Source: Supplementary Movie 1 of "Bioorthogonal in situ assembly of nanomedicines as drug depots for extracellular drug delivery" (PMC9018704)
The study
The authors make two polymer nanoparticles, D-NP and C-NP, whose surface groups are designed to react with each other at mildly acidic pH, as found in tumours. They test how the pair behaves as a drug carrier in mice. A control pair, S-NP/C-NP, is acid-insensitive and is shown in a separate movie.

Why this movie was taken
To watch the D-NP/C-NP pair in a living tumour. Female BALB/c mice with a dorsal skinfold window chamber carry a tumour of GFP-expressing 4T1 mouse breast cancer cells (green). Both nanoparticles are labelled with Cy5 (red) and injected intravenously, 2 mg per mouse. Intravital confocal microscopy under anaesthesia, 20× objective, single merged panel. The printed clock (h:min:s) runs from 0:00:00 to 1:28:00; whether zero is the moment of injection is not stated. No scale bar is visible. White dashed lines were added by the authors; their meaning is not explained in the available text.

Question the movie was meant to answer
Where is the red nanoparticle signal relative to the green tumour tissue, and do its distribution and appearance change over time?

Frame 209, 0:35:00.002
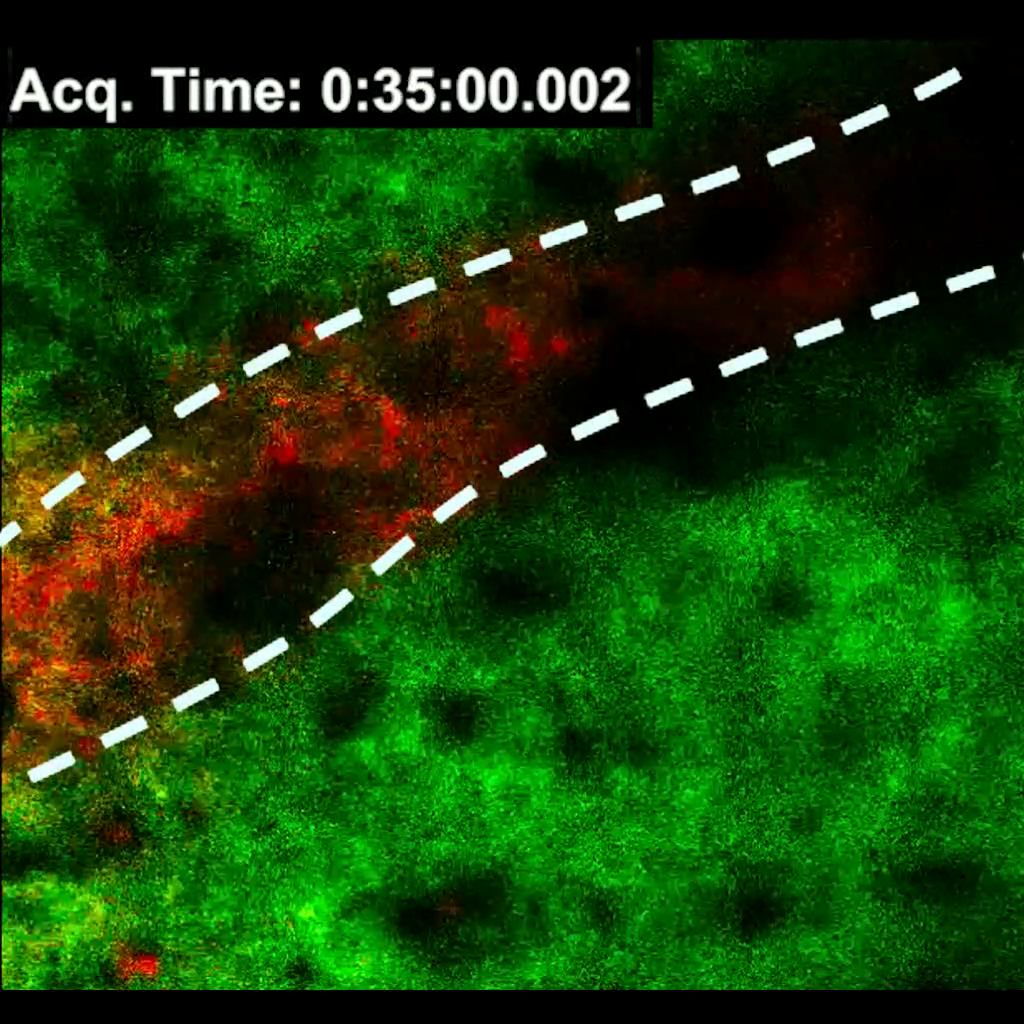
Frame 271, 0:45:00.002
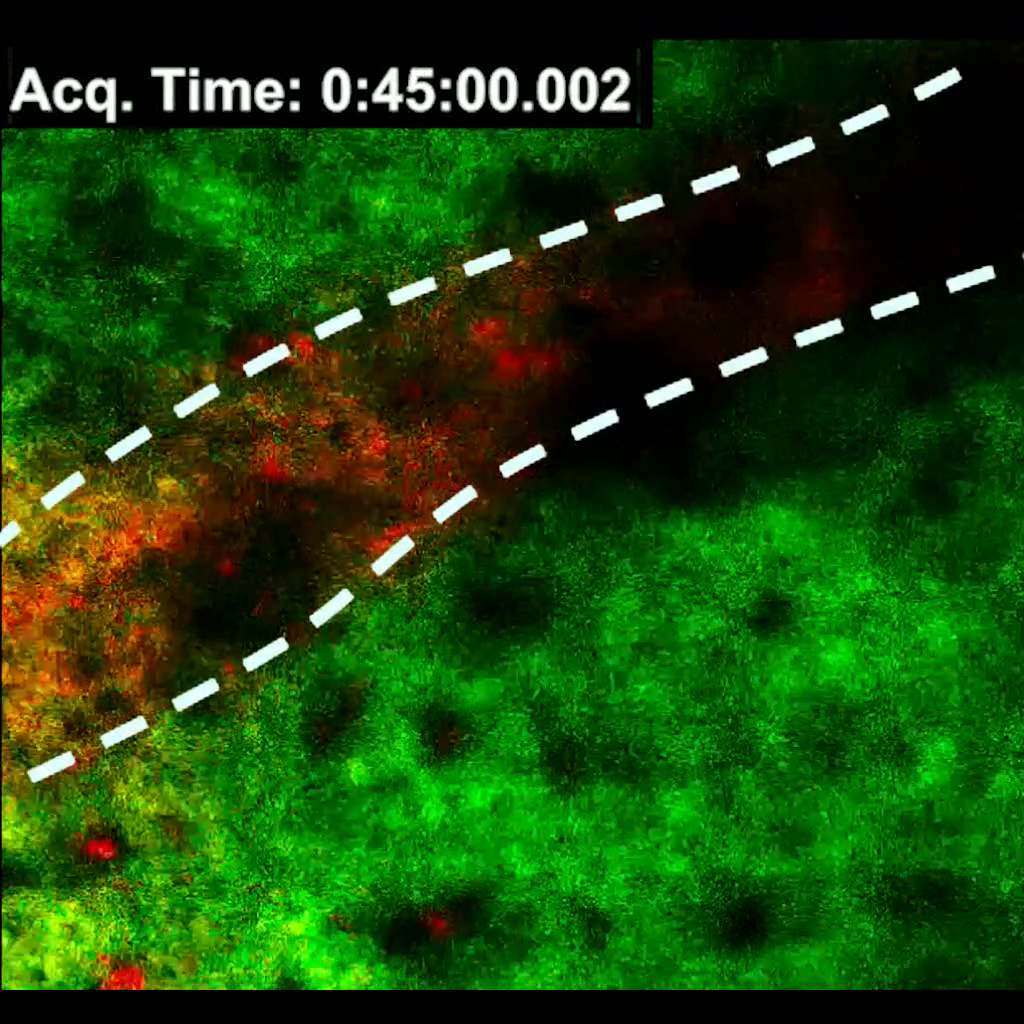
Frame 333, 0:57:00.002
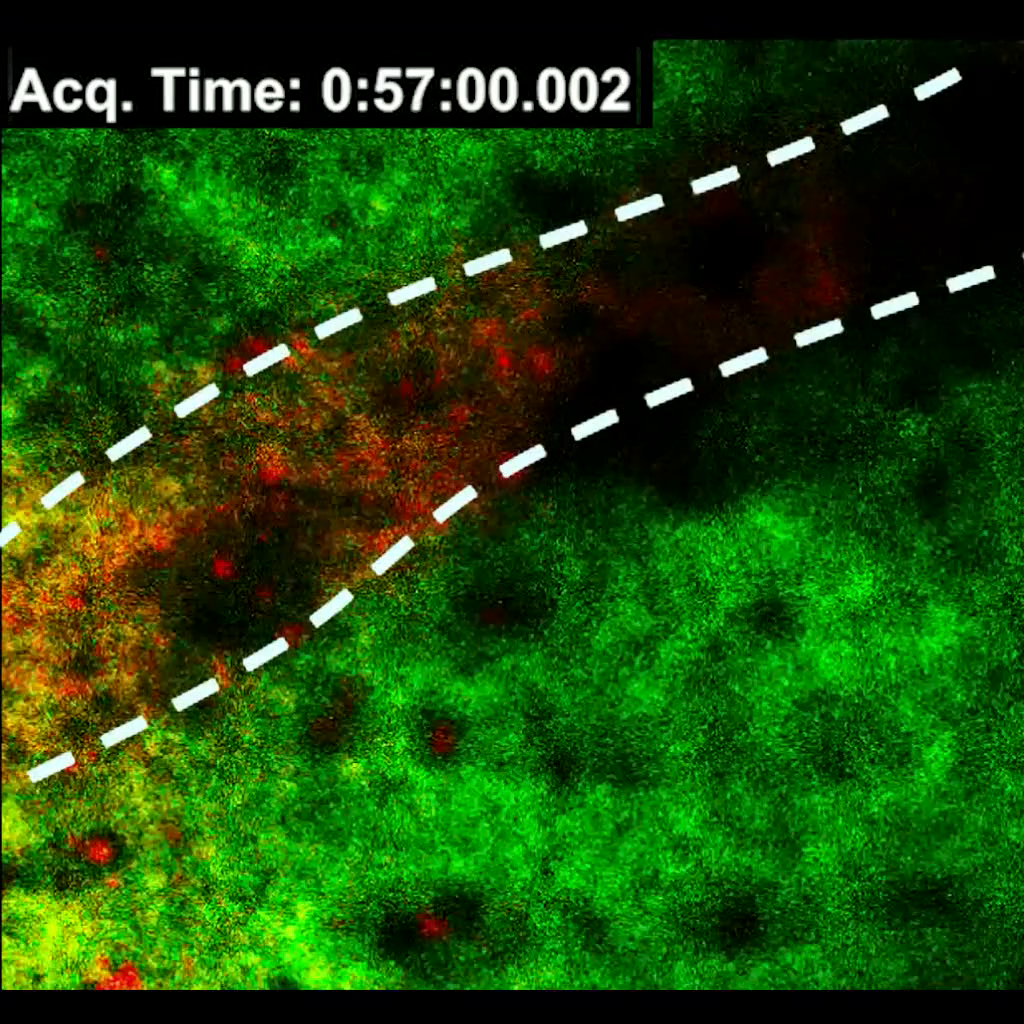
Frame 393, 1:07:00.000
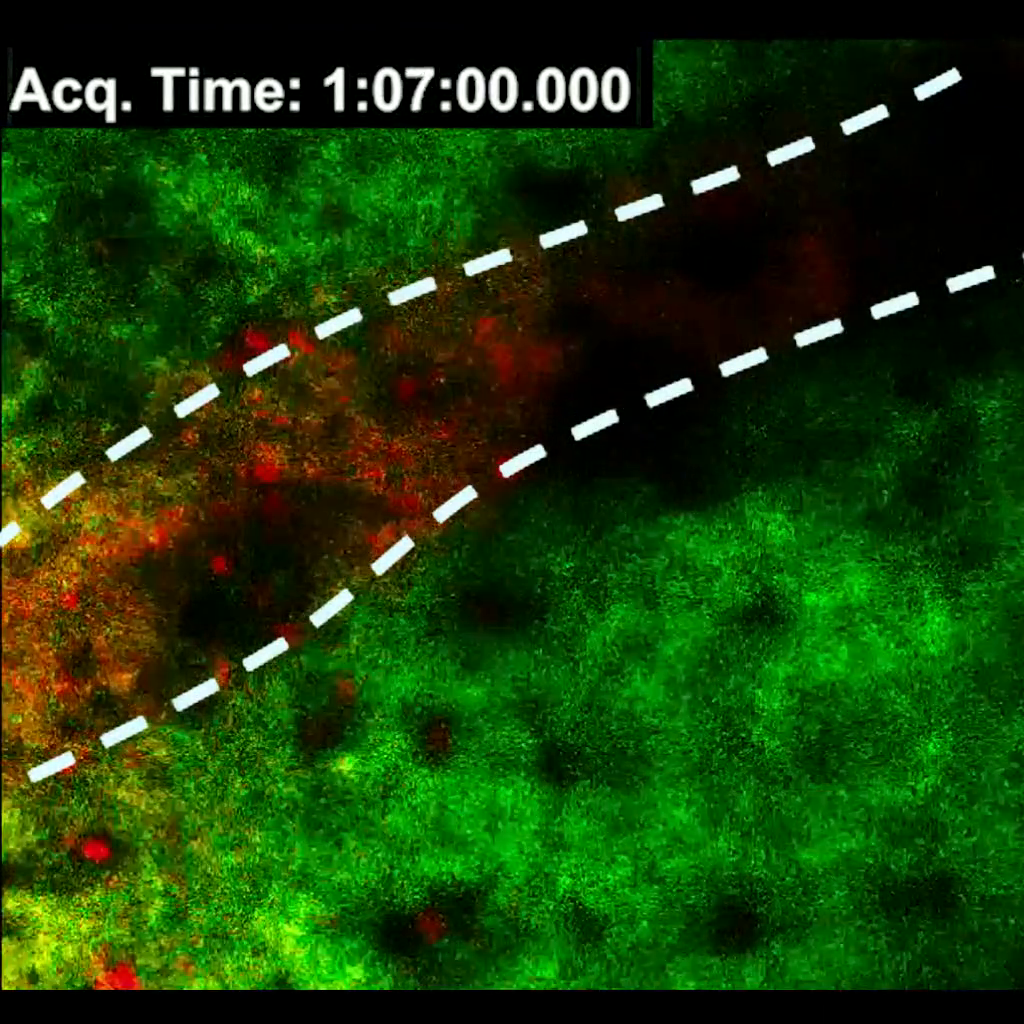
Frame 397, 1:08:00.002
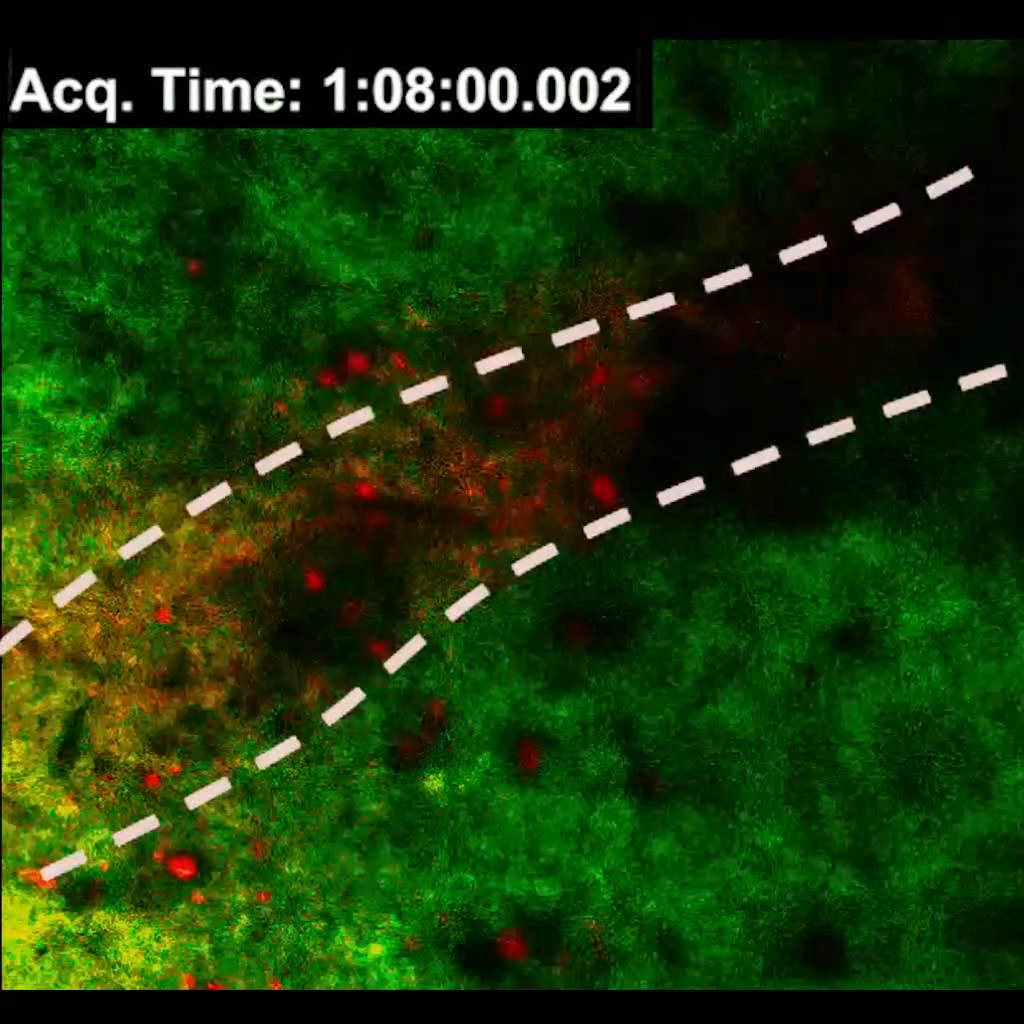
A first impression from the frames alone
Pockets seem to fill diffusely and then condense to a compact deposit, each at its own time. In the pocket nearest the bright end, Cy5 is a loose, grainy fill up to about 0:35. By about 0:37 to 0:39 it is a smaller, brighter spot, which then persists. The elongated pair and the pocket farther along seem to follow later: a dim smear around 0:50 to 1:08, then sharper deposits by 1:17 to 1:19. One refocusing event should sharpen all pockets together, so staggered timing suggests a local process. Inference: a host cell may gather particles into a perinuclear lysosomal compartment, or leaked D-NP and C-NP may assemble once locally concentrated. The second is the behaviour the pair was designed for, but one Cy5 label on both particles cannot distinguish them. Local depth differences could still stagger focus, and the 1:08 change of settings sharpens some spots.

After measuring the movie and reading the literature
Tumour pockets fill gradually; no condensing was detected
In one mouse tumour movie, small gaps below a red corridor each begin collecting injected nanoparticles at their own time and then brighten in place (7 of 7 gaps), instead of filling loosely and shrinking to a dense clump (0 of 7); what causes the filling was not tested.

What cannot be tested comes first: this is one field of one mouse, one dye on both particles, one plane and 8-bit video. The cause of the red spots is therefore open.

In this living 4T1 tumour, red nanoparticle signal collects in small gaps that lack green tumour cells, below a red corridor. The first reader saw a loose fill tighten into a compact deposit, at a different time in each gap. The different times hold up in part; the tightening does not.

I reduced the file to about 62 true exposures and aligned the tissue with the authors' dashed lines masked, since the field was moved twice. Picking every compact late spot in the green-poor gaps below the wall gave seven sites. Before the 1:08 change of settings, total red rises 1.4- to 5.8-fold in 7 of 7, and the surrounding ring gains red in 7 of 7. A condensing pool, with rising core share, no rise in total and a ring that empties, is found in 0 of 7. One of seven shows a rising core share, but with a 4.7-fold higher total. In the near gap at 0:34 to 0:38, width goes from 15.1 to 14.1 pixels while total nearly doubles. Simulated shrinking spots were recovered up to 35 pixels but not at 45, so a very broad faint start could be missed.

The near gap starts first (about 0:21) and the right gap last (0:52 to 1:12, by threshold). The order of the others depends on threshold.

Some results go against this reading. The upper half of the pair narrows if later exposures are included. Five of 60 sites elsewhere look condensation-like. Plane drift probably adds to the near gap's rise.

Host-cell uptake is my preferred cause, at about 45%: the spots are cell-sized, lie in green-free gaps, and resemble deposits seen in perivascular host cells by another group. The acid-insensitive control also fills a dark pocket in place. Against it, the authors' bulk assay finds most Cy5 outside cells, and compact two-colour spots at 96 h need the reactive pair. Extracellular assembly by steady capture therefore remains possible, although the two pairs do not differ in extracellular content at 2 to 6 h.

The paper reports large aggregates at 6 h and no per-site timing. What is left as new is that timing, in one movie. Z-stacks, two particle colours and a macrophage label would decide the cause.

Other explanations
1. Extracellular D-NP/C-NP assembly growing by capture (authors' reading), about 30%. For: Fig. 3e spots from 6 h only in D-NP/C-NP; DiI/DiD co-located spots at 96 h (Fig. 5c); mostly extracellular content. Against: the extracellular ratio of D/C-NP to S/C-NP is about 1 at 2 h and 6 h (Supplementary Fig. 19c), so no bulk effect of assembly in this time window; no conversion of a diffuse pool into a spot in 7 of 7 pockets. Steady capture would also keep the width constant, so the movie cannot separate this from uptake.

2. Plane drift revealing existing deposits, about 10% as the whole cause, but a likely contributor. For: during 0:36-0:42, when A rises, red in the bright end goes 91 to 108 and GFP 46 to 68; E falls from 131 to 85 after 1:19. Against: separate onsets; slow rises in C and D with no matching step in GFP gradient, a noisy measure.

3. Display or setting change at 1:08: real (GFP at right from about 105 to 67). It can account for the late sharpening of the pair and part of E, not for onsets before it.

4. Small vessels or lymphatics crossing the plane and filling slowly: about 10%, not tested.

5. Condensation of a diffuse fill: about 5%.

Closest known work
PMC4711745 (opened in part) is nearest: window-chamber time-lapse; nanoparticles leave vessels (<1 h), enter perivascular host cells (1-3 h) and form cell-sized 7 +/- 1 um deposits by 24 h; macrophages act as depots. Same: setting, spot size, slow local accumulation. Differs: PLGA-PEG Pt particles, HT1080 tumour, host cells identified.

PMC10674452 (opened in part): 4T1 model; PLGA-Cy5 forms local clusters along vessels in 20-30 min without a reactive pair. Same: early local clusters. Differs: particle, and sites at vessel walls.

PMC12834011 (opened in part): review.

PMC9018704 is the source (opened).

Left as new: only the per-site timing in one movie, with onsets spread over about 40 min and growth at roughly constant width.

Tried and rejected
Condensation in the pockets: 0 of 7, checked with simulated spots. Registration on the unmasked image: locked to the dashed lines, redone. Order by distance from the bright end: not supported, since D at 480 px is no later than C at 428 px by fit or at 5-12 grey levels. Field-wide spot count, 57 to 174: catches grain, not used. The same compact-spot detector also gives 51 hits in the control movie, many on grainy texture, so it does not separate the two particle pairs. GFP gradient as focus measure: noisy and altered at 1:08, weak evidence. Fits below 20 grey levels sit at bounds and were dropped. Unbiased sites over the whole field: outside the pockets results are mixed, including 5 of 60 with a condensation-like pattern, not followed up.

